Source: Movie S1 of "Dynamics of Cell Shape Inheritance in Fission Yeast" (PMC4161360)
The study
The authors take Schizosaccharomyces pombe gene deletion strains chosen because their cells often fail to grow axially straight, film single cells and their progeny over about four generations, and measure the curvature of each cell after birth and before septation. Wild-type cells are rod-shaped and grow at their ends.

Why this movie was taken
It is an example lineage from one deletion strain, tip1Δ, which lacks Tip1, a protein that localises to microtubule plus ends. Cells were attached to a lectin-coated glass-bottom dish under YES medium with 1.5% low-melting agar, so that they grow as a flat layer, and filmed at 30°C. Single panel, transmitted light, greyscale, no fluorescent marker. Each frame is a maximum intensity projection of the middle 2 µm of a z-stack (0.5 µm steps, 6 µm total), after image registration. 43 frames, 10 min apart, 0 to 420 min (clock printed in the frames). Scale bar 10 µm.

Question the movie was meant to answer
What shape does each cell have at birth and before division, and how does it compare with the shape of its mother?

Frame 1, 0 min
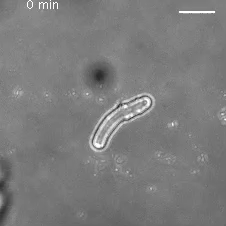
A fission yeast cell is a walled rod under turgor that lengthens by adding wall at its ends while its sides stay largely fixed. Active Cdc42, actin cables and exocytosis supply each growth site. From other work, microtubules running along the cell carry Tea1 and Tea4 to the tips, which keeps these sites centred on the long axis. Tip1, a CLIP-170-type plus-end protein, stabilises these microtubules; without it the bundles are short (PMC3627915), so landmark delivery probably weakens and growth can drift off axis. Because the wall preserves past growth, a bend can be passed to the daughters, and the lineage will test whether they keep it, straighten or bend anew.

The founder is already bent: its longer arm curves smoothly, and the axis turns near a small bump on the convex side and a notch opposite. These probably mark a birth scar, the edge between older wall and wall added since an earlier division, so growth may have changed direction there. At about 22 µm long and nearly 4 µm wide, it is well beyond the lengths reported at septation for wild type (about 13 µm) and even for tip1Δ (about 16.5 µm, PMC3627915), so it is probably late in its cycle. No septum clearly crosses it yet, and the even width suggests that diameter control survives although axis control has failed.

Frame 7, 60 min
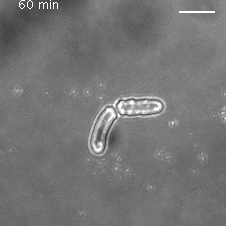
The founder completes septation and the two daughters separate, dividing its bent shape unequally between them. A septum is faintly visible by 20 min and clear at 30 min, just on the curved-arm side of the presumed scar. This supports a late-cycle founder. From other work, an actomyosin ring guides septum synthesis, then glucanases dissolve the primary septum and the outer wall. Turgor probably bulges the freed septal walls into the rounded new ends, which appear from 40 to 50 min.

One daughter keeps the smoothly curved arm, its axis turning by about 25–30°, while its sister receives the nearly straight, slightly uneven part, including the scar near its new end. Each is about 12 µm long at 40 min and about 13–14 µm at 60 min. Their curvature at birth thus comes largely from the piece of mother wall each received, before much growth of their own.

Between 50 and 60 min the sisters hinge sharply at their remaining contact. This is probably mechanical release as the wall gives way, so their wider angle is not new cell curvature.

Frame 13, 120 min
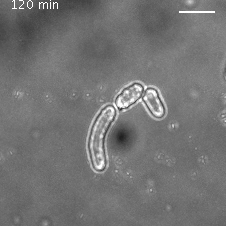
The two sisters now run on different schedules: the straighter one divides again while the curved one keeps growing. The straighter cell lengthens by only about 2 µm, mostly at its old end, then a septum appears near mid-cell by 100 min, when it is about 15 µm long. Such a pause fits the redirection of actin and secretion from tips to division site known from other work. Its daughters hinge apart between 110 and 120 min, again probably by abrupt mechanical release, and both are born short (about 8–9 µm) and nearly straight, like their mother.

The curved sister lengthens to nearly 20 µm, almost entirely at its old end, with no septum visible. Its bend deepens as it grows: the axis turned by about 30° at 60 min and by more than 50° at 120 min, because the new tip wall continues turning the same way. Growth therefore extends the inherited bend instead of correcting it. Off-centre landmark delivery could explain this. It is slightly narrower than its sister (about 3.7 against 3.9–4.0 µm), but at equal surface area, the quantity size control is thought to read (PMC3956294), that would add only about 1 µm of length, so the delay probably has another cause.

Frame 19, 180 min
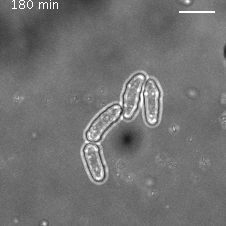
The curved cell now stops elongating and divides, splitting its bend between two daughters. It gains less than 1 µm before a septum appears faintly at 140 min and clearly at 150 min; the sister halves are coming apart by 160 min. It septates at about 20 µm, some 40 min and 5 µm later than its slightly wider sister. Its surface area is then roughly a quarter larger than hers was, so a shared area threshold does not explain the delay. tip1Δ cells septate at about 16.5 µm on average in other work (PMC3627915), so the two fall on either side of that mean.

The septum lies within the bend, slightly toward the old end, giving daughters of about 12 and 10 µm. The longer keeps a gentle curve and the shorter is nearly straight, so division can make straighter cells without any corrective growth. The angle that opens between them is again probably mechanical hinging.

The two short cells, with no septa yet, grow to about 12–13 µm and swing nearly parallel. Both stay roughly straight but develop tapered tips beyond lateral shoulders, probably new, narrower wall meeting older wall. The taper near their mutual contact hints at new-end growth, but rotation obscures each end's contribution.

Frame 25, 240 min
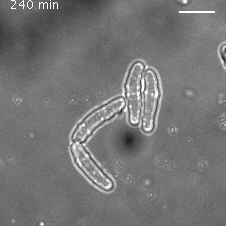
All four cells are in a sustained elongation phase, adding wall at their ends, and none has yet separated. The older, shorter-born pair grows from about 13 to nearly 18 µm, and the younger pair reaches about 18–19 and 16–17 µm. In the outer of the older sisters, the shoulder serves as a fixed wall landmark: the tapered end beyond it gains roughly 3 µm and the opposite end nearly 2 µm. This supports the earlier hint of new-end growth and indicates bipolar extension.

That cell also becomes slightly bowed around its shoulder, and the once nearly straight younger cell gains a gentle arc. Bends can therefore arise during growth as well as by inheritance, probably through off-axis tips, although pressure from neighbours could contribute. The longer younger cell retains its inherited curve.

The younger sisters gradually fold to a sharper angle, probably pushed by their own elongation while attached. A faint line across the middle of the inner older sister at 230–240 min may be a starting septum.

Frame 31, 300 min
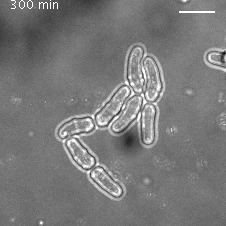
All four cells divide, so the lineage reaches eight cells and bends are partitioned again. The faint line in the inner older sister was a septum: it is clear at 250 min, followed by the outer sister's near its shoulder by 260 min and both younger cells' by 270 min. The lag between pairs shrinks from about 40 to 20–30 min. The older pair, born shorter, took longer to reach division, as size control would predict; but the younger sisters, born about 3 µm apart, septate almost together at about 19 and 18 µm, so birth length alone does not set the timing here.

The longer younger cell passes most of its inherited curve to one daughter, leaving the other nearly straight. In the curved daughter the axis turns by only about 20° at 280 min but by about 40° at 300 min, as its outer end pushes past the neighbouring cell. The shorter one yields fairly straight daughters. Two daughters of the older pair lie side by side and are bowed for different reasons: one already turns by more than 35° when it separates, while the other turns by about 15° at birth and about 45° by 300 min, as both grow from about 9–10 to 13 µm. Off-axis growth probably contributes to the new bending, but crowding could too.

Sisters again swing apart at separation, probably through turgor-driven release, changing the angles between cells rather than their curvature.

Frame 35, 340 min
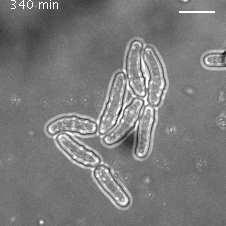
All eight cells elongate and none separates, as expected for a return to tip growth after division. Each gains roughly 2.5–4.5 µm, reaching about 14–18 µm, while width stays nearly constant; growth thus remains confined to the ends even where the axis is bent.

In the pair of sisters at the far end of the chain, the once blunt end facing its sister tapers beyond a fixed shoulder. That end was made by their last division, so this strengthens the case for new-end growth. The cell that inherited most of the younger lineage's curve keeps its arc, about 40°, while its free tip extends, again without correcting the axis.

The two side-by-side bowed cells stay bent, and one turns more sharply at its shoulder. A gap opens between their flanks, which argues against simple mutual moulding, although end contacts could still bend them. One of the two cells at the centre, nearly straight at birth, is now also bowed, by about 30°, with its concave flank against its neighbour, so there either off-axis growth or contact could be responsible. Faint cross-lines near the side-by-side cells' shoulders are off-centre, so they are probably scars rather than septa. Neighbours pivot and slide, probably pushed by their own elongation.

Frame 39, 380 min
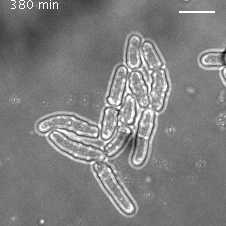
Five of the eight cells now switch from tip growth to division, separating four of them into sisters. The first of the side-by-side bowed cells septates at 350 min and its daughters are apart by 370 min. Its bowed neighbour and the two cells at the centre of the group have septa by 370 min and are apart by 380 min; a fifth cell then septates. The first septum forms near mid-cell, away from the line seen near its shoulder at 340 min, supporting that line as a scar.

Each side-by-side bowed cell yields two straighter daughters, about 9–11 µm long, though shoulders persist in the inner ones. Septation thus again divides curvature that growth did not correct. The bowed central cell divides less evenly: one daughter keeps a clear arc, about 40°, while the other is short and nearly straight. Some new pairs hinge by 380 min, probably through turgor-driven release.

The strongly curved cell and the two far-end sisters instead gain about 3 µm, reaching 17–18 µm without clear septa. The curved cell keeps its arc or slightly deepens it. The adjacent far-end sister is now visibly bowed, but not by a fresh turn: her slight birth curve of about 15° has grown to about 30° because the new wall continues it. Off-axis growth is likely, although her growing tip meeting a neighbour could contribute.

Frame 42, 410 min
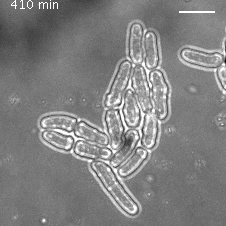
The remaining three cells enter division, so all eight have now made this switch within about 60 min. The fifth cell's daughters separate by 390–400 min and hinge sharply, probably through turgor-driven release. The bowed far-end sister is clearly septated at 390 min and the strongly curved cell at 400 min; both pairs are apart by 410 min. The outer far-end sister, longest to wait, now shows a faint mid-cell septum.

The curved cell's outer daughter keeps a gentle arc while its inner sister is nearly straight, so septation again divides an inherited bend that growth never corrected. The bowed sister likewise yields two short, straighter cells.

The earlier-born daughters resume elongation, gaining roughly 1.5–2.5 µm. One central daughter shows a new off-axis turn: between 380 and 410 min her division-made end lengthens from about 2.5 to 4 µm beyond a fixed shoulder and steps out to her free flank, no longer in line with the body. Misplaced new-end growth probably causes this, though her sister abuts the end. The neighbouring daughter born with an arc keeps it as a growing tip slides along her concave flank. Since she was already bent when she separated, that contact did not create her bend at this stage, although it may maintain it; an out-of-focus shadow blurs the boundary.

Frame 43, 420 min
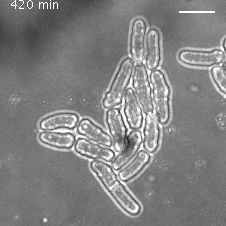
The last unseptated cell finishes building its septum, so at the end of the movie the lineage stands at 14 separated cells plus one divided but still joined pair. The faint line in the outer far-end sister has become a clear cross-wall near mid-cell, while its side walls remain continuous, so cell-wall cleavage has yet to follow. The cell is nearly straight, so both daughters should be too.

The two newest pairs hinge further at their joints, probably by turgor rounding the freed ends. The curved cell's outer daughter keeps its arc as it swings, which separates the inherited wall shape from passive rotation.

Earlier-born daughters lengthen only slightly. The central daughter whose new end stepped aside still carries that offset, now a broad foot on her free side. Her arced neighbour still curves around an adjoining tip, a bend she has had since birth, and the shadow still hides the boundary between them. Overall, inherited bends persist or deepen through growth, new ones arise during elongation, and septation divides them unequally. Without wild-type cells here, the movie cannot show how much is due to losing Tip1.

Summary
Each fission yeast cell is a turgor-pressurised walled rod that extends at its ends, stops to build a septum, and then splits the wall so that two cells separate. From other work, Tip1 helps microtubules place growth landmarks at the tips. In this tip1Δ lineage, width stays nearly constant while axes often bend.

The founder, already bent, septates by 30 min and its daughters are apart by 50 min. The straighter daughter divides first (septum by 100 min), while the curved one grows to about 20 µm and septates at 140–150 min. Four cells elongate until about 240 min and all septate by 270 min, giving eight by 300 min. These elongate to about 340 min and enter division between 350 and 410 min. The movie ends at 420 min with 14 separate cells and one septated pair.

Sisters often hinge abruptly as they part, probably by turgor-driven release, which changes the angle between cells rather than their curvature.

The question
The movie answers this partly. A cell's shape at birth largely matches the piece of mother it receives. The founder's bend passes mainly to one daughter (0–60 min), and an arc can be followed through its descendants to one cell at 420 min. Sisters can therefore differ, and bent mothers can yield straighter daughters (160, 380 and 410 min). Before division, inherited bends are kept or deepened, with no clear correction: the founder's curved daughter goes from about 30° to 55° (60–140 min), her longer daughter stays at 25–28° (150–260 min), and that cell's curved daughter goes from about 20° to more than 40° (280–370 min). Some nearly straight-born cells also bow (240, 300 and 340 min).

I estimated bends from cell outlines in one lineage, and they are least certain where cells touch. The founder's birth and the last cells' divisions lie outside the movie. The study's wild-type movie shows mostly straight cells, but also sister hinging and wall shoulders, so those two features do not need loss of Tip1. One lineage per strain cannot show how much bending does.

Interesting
1. The founder's straighter daughter septates about 40 min earlier, at roughly 15 µm, whereas her sister reaches about 20 µm. She is only about 7% wider, too little for a surface-area threshold to explain the gap, so cell-cycle state or noisy mitotic entry may contribute. Other work finds that tip1Δ cells septate at about 16.5 µm on average (PMC3627915). Confidence is moderate that area fails for this pair, low on the cause. Test: measure length, width and area across many sisters, with and without Cdr2.

2. Tapered ends extend beyond shoulders that stay fixed (180, 240 and 340 min). New wall may be laid down at a narrower diameter than older wall, leaving a record of growth. I am fairly confident of the shoulders, less of the cause. Test: pulse-chase the wall with fluorescent lectin while imaging active Cdc42.

3. One central daughter's new end steps off the body axis beyond a shoulder, toward its free flank (380–420 min). New ends may be where misplaced growth most easily starts a bend, but its sister abuts that end, so contact could steer it. Confidence is low to moderate. Test: compare isolated and crowded tip1Δ and wild-type cells, imaging Tea1 and active Cdc42 at new ends.

